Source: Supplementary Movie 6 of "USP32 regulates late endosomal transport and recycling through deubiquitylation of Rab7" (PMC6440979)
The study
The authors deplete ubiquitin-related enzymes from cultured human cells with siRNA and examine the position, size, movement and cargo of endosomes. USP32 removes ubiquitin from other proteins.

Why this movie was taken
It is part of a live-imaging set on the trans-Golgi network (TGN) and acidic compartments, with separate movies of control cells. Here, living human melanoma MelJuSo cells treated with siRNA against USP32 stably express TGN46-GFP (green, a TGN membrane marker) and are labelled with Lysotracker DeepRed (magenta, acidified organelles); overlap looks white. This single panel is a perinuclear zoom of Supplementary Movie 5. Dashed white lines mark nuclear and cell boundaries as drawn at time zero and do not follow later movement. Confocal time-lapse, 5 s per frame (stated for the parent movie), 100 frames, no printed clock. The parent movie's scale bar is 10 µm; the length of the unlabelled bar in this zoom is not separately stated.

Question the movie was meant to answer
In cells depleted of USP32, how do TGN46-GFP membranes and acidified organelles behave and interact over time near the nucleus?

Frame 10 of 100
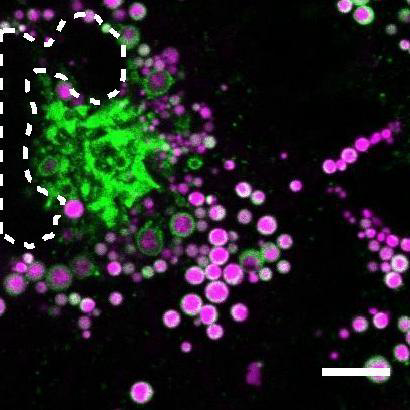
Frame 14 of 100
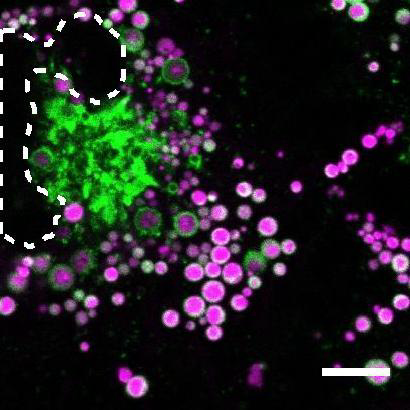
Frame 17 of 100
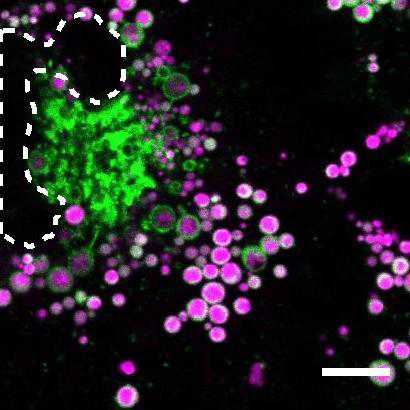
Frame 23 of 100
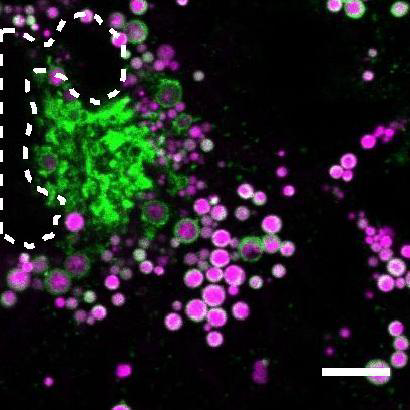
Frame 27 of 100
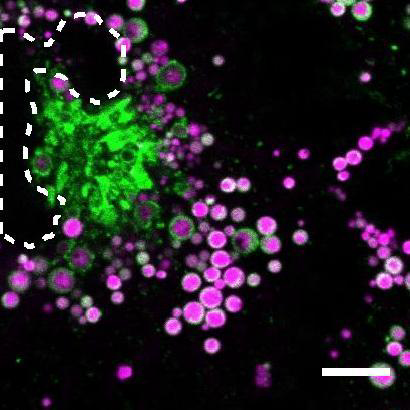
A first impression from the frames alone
The vacuole's trips along the nuclear lobe look quasi-periodic, with about 14-16 frames (roughly 70-80 s) per cycle. Seen: the notes describe repeated reversals, but read across the sampled frames, the turns farthest from the TGN fall near frames 14, 29, 43, 57, 73 and 88. The turns nearest the TGN fall near 23, 35, 51, 67, 81 and 95-100. The spacing is more even than a random tug-of-war would usually give, and rounding or pointing of the vacuole often accompanies a reversal. Established: opposing motors give bidirectional movement, usually with irregular switching. Inference: a restoring element, such as an elastic tether to the TGN or nuclear envelope, a bent microtubule, or load-dependent motor switching, could make a large vacuole oscillate. The turning frames are read by eye from a subset of frames, and only about five cycles are available.

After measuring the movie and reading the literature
One large vacuole shuttles at surprisingly even intervals
In one cell lacking USP32, one large vacuole beside the Golgi moved back and forth over 3-6 micrometres about every 73 seconds for some five cycles, more evenly than simple random shuttling usually gives, but none of three similar vacuoles tracked soundly did the same, so it may be a lucky run.

Limits first: this is 1 vacuole in 1 cell, about five cycles. 0 of 3 comparable vacuoles tracked soundly repeat it, the control frames viewed hold no such vacuole, and microtubules and motors were neither labelled nor inhibited. So cause, and any role of USP32, are untested.

The first reader saw a large TGN46-rimmed vacuole travel back and forth along a nuclear lobe and judged the turns unusually even. That reading of the frames is right. Tracked in every frame, its vertical position is farthest from the TGN at frames 14, 28, 44, 57, 72 and 87 and nearest at 22, 35, 50, 67 and 81. A second tracker started only at frame 9, and the centre of the acidic lumen, agree. A cycle takes 14.7 +/- 1.3 frames, about 73 s, with swings of 3-6 um.

It is not an obvious imaging artefact. TGN drift is under 1.6 px, sharpness and brightness lack the rhythm, and neighbours barely follow (gain 0.07) and lack it too. The nuclear edge could not be tracked.

Is it more than random shuttling? Autocorrelation at lag 15 is 0.53, with similar peaks in both halves. Persistent confined motion fitted to the track gives this in 0.1% of simulations, or 1.5% when the best direction is chosen. Other tests go against a clock. Spectral concentration is ordinary, the horizontal movement lacks the rhythm, and TGN distance shows it only weakly. Independent runs of moderately even length give the same evenness in 5-15% of simulations. The vacuole was also picked by eye from a crowded field.

A fixed tether or single bent track predicts fixed turning places; here they wander by several micrometres and the sense of circulation changes. USP8-depleted cells gave 0 of 16 rings above 0.3, with less secure tracking.

The paper maps displacement and mean motility of late endosomes (Fig. 6); Fig. 3 and the text and supplement passages read describe no oscillation. The nearest work opened finds memoryless reversals of phagosomes. What would be new is only the even spacing; eight searches found no report of it.

Verdict: the even turns are real in this one track, most likely confined motor-driven shuttling that happened to be regular (67%); a true oscillator remains possible (25%). Longer tracks of many such vacuoles with a microtubule label would decide.

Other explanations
1. A restoring element or clock: elastic tether, bent microtubule or load-dependent motor switching (about 25%). For: lag-15 and lag-30 peaks, both halves agree, oscillating AR(2) preferred. Against: shifting turning points, no rhythm in x, weak lag-15 peak in TGN distance, 0 of 3 repeats. Nothing here separates the three mechanisms, and none was tested.
2. Passive carriage or pushing by neighbours, TGN or nucleus (about 5%). Against: neighbour gain 0.07 with no 15-frame rhythm; TGN drift below 1.6 px. For: neighbour correlation at the null limit in the nearest shell; TGN centre of brightness correlates 0.37 with vacuole y. The nuclear edge is unlabelled and was not tracked, so this part of the first reader's test was not run.
3. Stage, focus, splicing or tracking artefact (about 3%). Against: two trackers and the lumen centroid agree; drift, sharpness and brightness do not share the rhythm.

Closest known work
Nearest, PMC5954897 (opened, passages): phagosomes with opposing motors reverse frequently; motor choice is memoryless. Same: repeated reversals of a large membrane organelle. Differs: optical trap, no fixed period. What is left as new: the even 73 s spacing over micrometres, in one vacuole.
PMC5719076 (opened, passages): large phagosomes move persistently to the nucleus, small ones bidirectionally, about 0.03 um/s. Same: large organelle near the nucleus. Differs: ours shuttles; no rhythm in the passages read.
PMC10662051 (opened; no match for oscillat, periodic or tether): vesicles with dynein and kinesin reverse without regulators (abstract). Differs: in vitro.
PMC3069964 (abstract only): spring-like behaviour of motor-driven melanosomes perpendicular to the track.
PMC3908945 (abstract only): enlarged lysosomes' transport versus diameter.
PMC9232216 (abstract only): a dynein-microtubule complex crosslinked with DNA origami oscillates; man-made precedent.
Eight searches found no report of rhythmic shuttling of an endosomal vacuole at this period.

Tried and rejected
Automatic linking of rings and magenta blobs in Movie 5: none reached the target's peak (best 0.49 ring at lag 23, 0.32 blob), but detection was swamped by false positives (about 1,800 rings per frame) and the target itself was not recovered, so it is not counted as a negative. Seeded Viterbi tracking recovered the target (0.54 at lag 15) but jumped to brighter neighbours for several others; best of the rest in Movie 5 was 0.35 at lag 38. A magenta-penalised variant lost the target into the TGN, so its listed correlations with the target (including 0.68 for Z4) are void; Z1, Z2, Z4, top and magenta-blob tracks failed. Only L1, L2, L3 looked sound in the montage and were used (L2 without its first 12 frames); that variant therefore has no working positive control, though the plain tracker does. L2 y has a value of 0.41 somewhere in lags 8-35, but 0.04 at lag 15. A steady orbit was rejected: circulation changes sign. Rim and lumen brightness carry no 15-frame rhythm. A check failed on an import; a check failed on its last line, redone in a check.

